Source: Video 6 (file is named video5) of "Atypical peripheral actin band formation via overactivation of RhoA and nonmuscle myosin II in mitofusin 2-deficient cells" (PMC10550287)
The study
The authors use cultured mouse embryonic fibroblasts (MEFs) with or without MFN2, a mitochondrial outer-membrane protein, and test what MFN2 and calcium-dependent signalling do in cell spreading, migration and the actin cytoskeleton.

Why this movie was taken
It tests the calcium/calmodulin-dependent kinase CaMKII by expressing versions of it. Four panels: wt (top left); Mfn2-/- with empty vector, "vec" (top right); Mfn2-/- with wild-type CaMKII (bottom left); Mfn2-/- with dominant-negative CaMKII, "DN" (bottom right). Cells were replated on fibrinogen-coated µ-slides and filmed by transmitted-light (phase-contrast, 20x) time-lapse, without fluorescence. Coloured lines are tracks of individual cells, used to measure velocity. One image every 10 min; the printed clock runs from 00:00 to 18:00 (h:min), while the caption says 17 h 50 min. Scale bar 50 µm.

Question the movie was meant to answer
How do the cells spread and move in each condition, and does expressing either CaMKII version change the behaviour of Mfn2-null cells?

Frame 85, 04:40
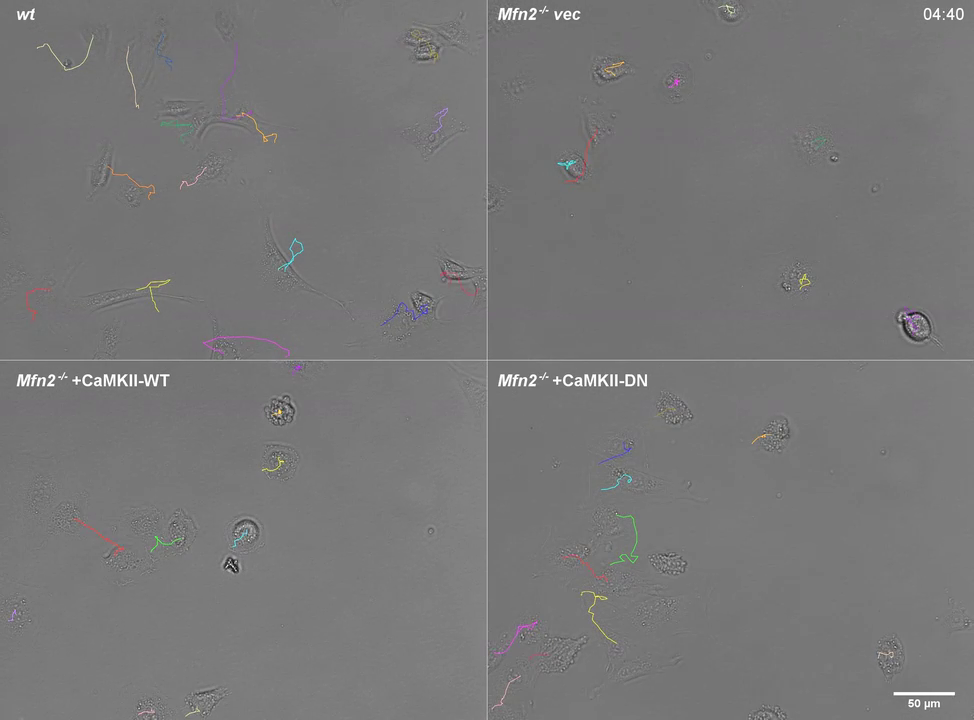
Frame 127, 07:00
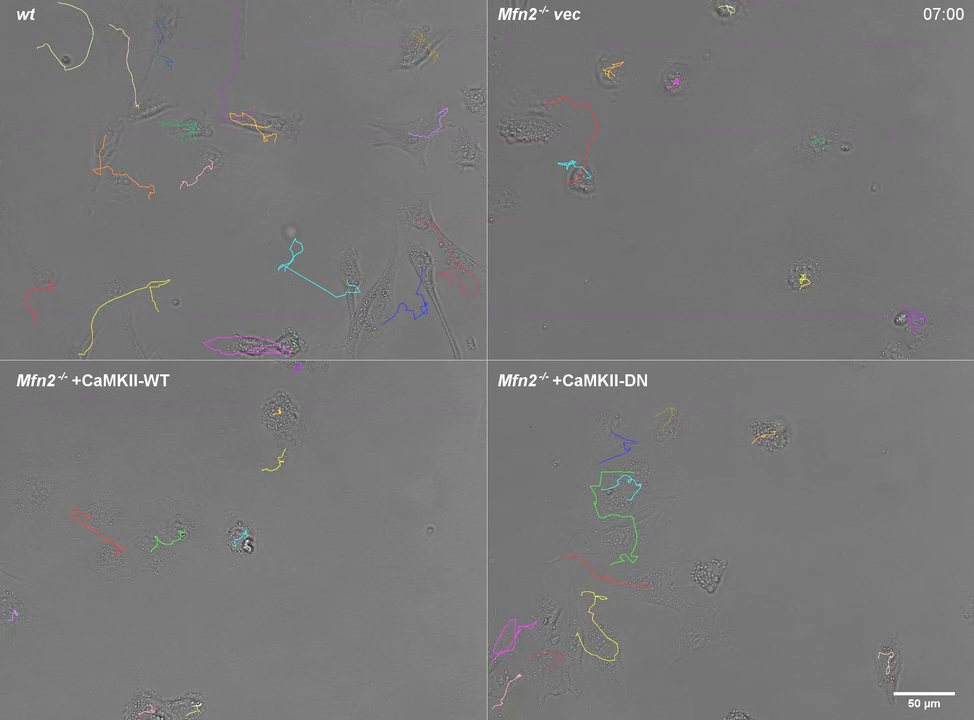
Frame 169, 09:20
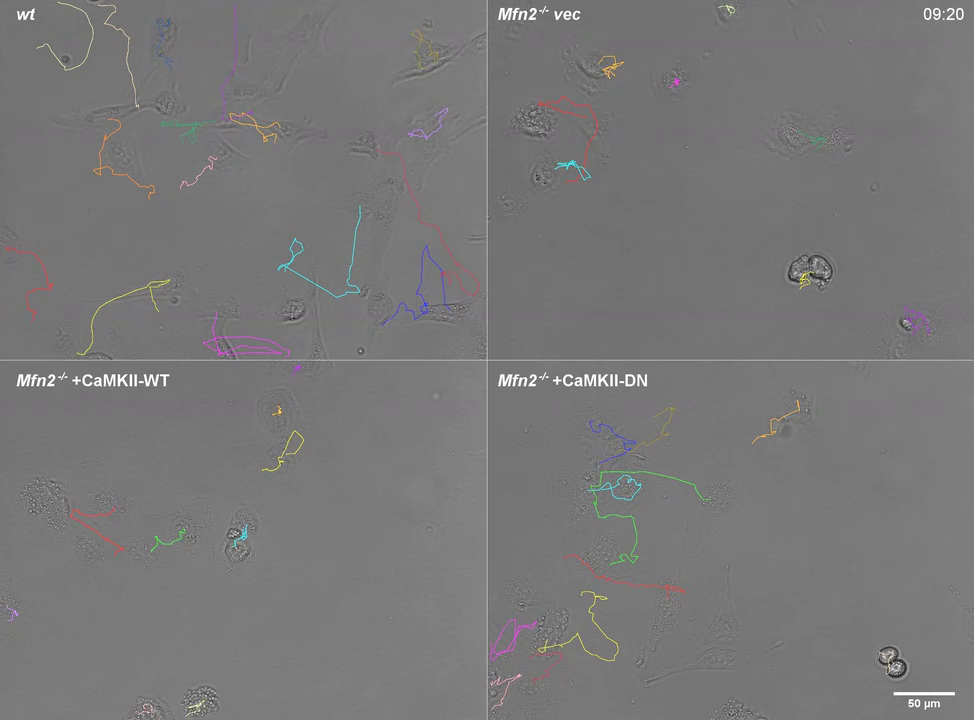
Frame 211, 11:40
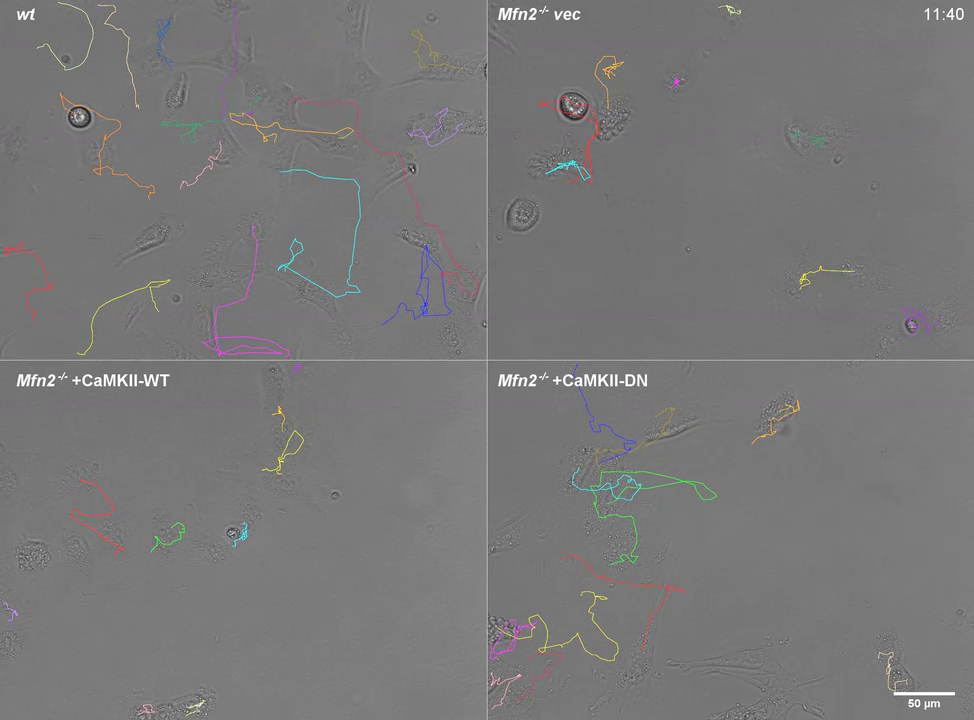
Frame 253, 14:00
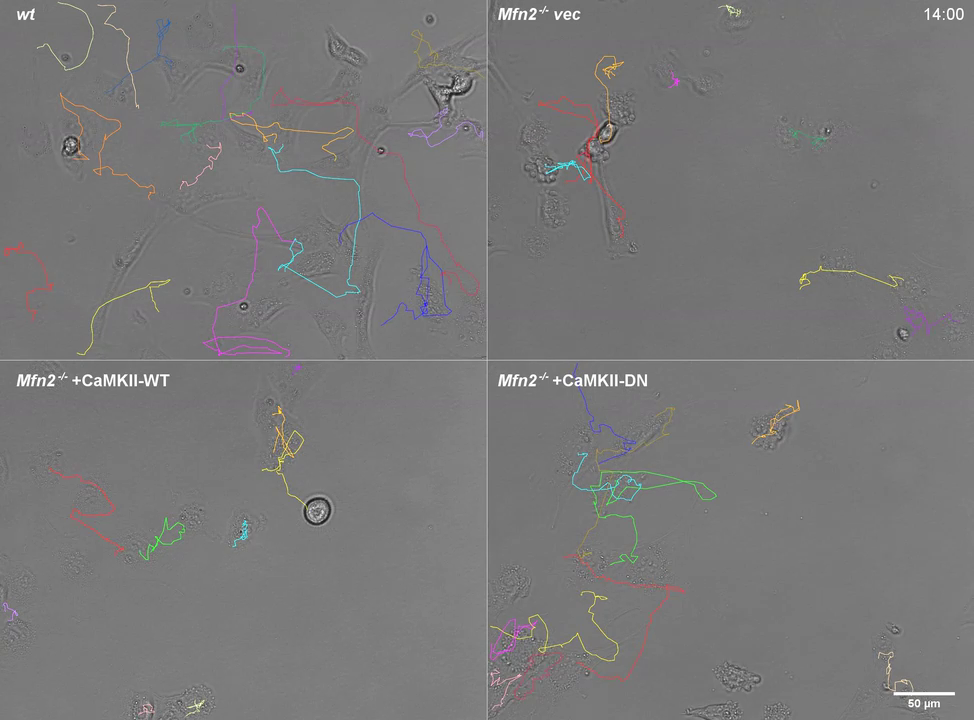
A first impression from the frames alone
Some Mfn2-null cells seem to round incompletely in mitosis, which could explain their fast re-spreading. Vector doublets at 08:40 and 09:20 look broad, irregular and granular, and one rounded vector cell at 11:40 is a wide, low-contrast dome. Many wt doublets are tight, highly refractile spheres. Mitotic rounding needs adhesion loss and cortical tension (established knowledge). Inference: null cells keep more adhesion or lower their tension sooner, so they start re-spreading from a flatter state. This is a specific alternative to faster re-spreading machinery. Some null CaMKII-WT and DN doublets are tight spheres too, so the effect is not uniform, and focus affects contrast.

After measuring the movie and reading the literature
Mfn2-null cells mostly round up before dividing
The flat-looking dividing cells without mitofusin 2 named here were caught ten to twenty minutes before or after a rounded stage, which all seven vector cells in this movie showed; they were wider than normal cells and lost their rounded look sooner, with no detectable link to how well they had rounded.

Before dividing, an attached fibroblast lets go of its substrate and tightens into a sphere; afterwards two round daughters flatten again. The first reader saw flat, irregular Mfn2-null dividing cells and suggested that they never round fully, giving re-spreading a head start. Height, adhesion and tension, which would test this directly, cannot be measured in these movies.

The stills mislead because images are ten minutes apart. The ragged vector doublet at 08:40 was a closed disc at 08:30 and flat by 08:50. The one at 09:20 had been rounded for two images. The dome at 11:40 was still rising: at 11:50 it is a tight sphere. The CaMKII-WT doublet at 14:20 came from a sphere. So 4 of 4 named cases are differences of stage, and 7 of 7 vector divisions here include a rounded stage.

Some measurements favour the reader. Vector rims are weaker than wild type (p=0.018). One CaMKII-WT cell never shows a closed sphere. Across the scored movies closed rims occur in 19 of 32 untreated null divisions against 29 of 34 wild-type ones, most clearly lacking in the AIP movie (2 of 5) and video 2 (0 of 2), while video 3 has 7 of 7. A subset that rounds poorly, or whose brief sphere was missed, remains possible.

Null discs are also wider here: 20.5 um in vector and CaMKII-WT, 17.2 um in wild type, with overlap. This could be size or flatness. Null pairs lose their refractile look sooner: below 60% after ten minutes in 6 of 7 vector, 6 of 7 CaMKII-WT, 3 of 6 DN and 5 of 19 wild-type divisions. In other movies that difference is never significant, and absent in the AIP movie.

The causal link is what fails. CaMKII-WT rims match wild type, yet the pairs flatten fastest, and neither rim nor width predicts retention in 19 wild-type or 20 null cells. The numbers are too small to exclude a weak relation.

The source paper shows this field only for velocity (Fig 4F,G) and studies spreading after plating (Fig 1); text searches found no mitosis or division, though Methods were not read. Five literature searches found general work on mitotic rounding, none on MFN2.

Verdict: the named images are a sampling artefact, the causal idea is not supported, and wider discs with faster flattening are a weak lead.

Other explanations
1. Truly incomplete rounding in a subset. For: 3 of 5 null divisions in the AIP movie and 2 of 2 in video 2 lack a closed rim; weaker vector rims. Against: 7 of 7 in video 3 and by eye 7 of 7 vector cells here do round; no link to flattening. About 40% that it occurs in some cells; about 15% that it explains the faster flattening. Height imaging, the test it needs, is not available.
2. Null cells are larger at mitosis (volume, ploidy or line drift). For: discs about 1.2x wider, also in CaMKII-WT nulls with dark rims; if spheres, about 1.7x volume (inference). Against: not significant in videos 2, 3 or AIP; size cannot be told from flatness. About 50% for the width difference.
3. Wt daughters stay loosely attached in this field. For: several wt doublets stay refractile for 4 to more than 8 images and drift. Against: 5 of 19 wt pairs flatten quickly. About 35% as a contributor.
4. Focus or panel contrast. For: contrast differs between movies. Against: the same vector cell goes from dome to sphere between consecutive images. About 20% as a contributor to rim darkness.

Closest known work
Nearest paper opened: the source, PMC10550287 (opened in part). Same null MEFs, circular after plating, with high RhoA and myosin II; it concerns interphase spreading, and what is left is behaviour around division.
PMC4521854 (opened at proliferation passages): Mfn2-null and wt MEFs differ in doubling time depending on serum; nothing on rounding or re-spreading in those passages.
Abstracts seen only: PMC7423972, PMC3763371, PMC6395754 (rounding driven by Ect2/RhoA, actomyosin tension, pressure); PMC9106588, PMC10104879 (loss of adhesion at mitotic entry); PMC7063569 (RasV12 enhances rounding). None concerns MFN2.
Left as possibly new: wider mitotic discs and earlier loss of refractility in Mfn2-null cells. No paper on this came up in five searches.

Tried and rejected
Automatic segmentation and linking fragmented under track overlays and crowding; used only to find events. Filled-area measurement (median 818 vec v 513 wt px2) merged neighbours in some masks (1411, 1496), so replaced by circle fits. Coverage depends on the fit: vector 5/7 with the fine grid, 3/7 with the coarse grid. Retention uses a fixed window, so crowded wt neighbours inflate it, and one wt value here (1.03) and one null value in video 4 (1.01) fall on the duplicate f250/251. Video 3 wt: many cells round and bleb in interphase; only 2 clear divisions scored. Events and doublet times were chosen by eye, unblinded; one field per condition, so cells are not independent experiments.

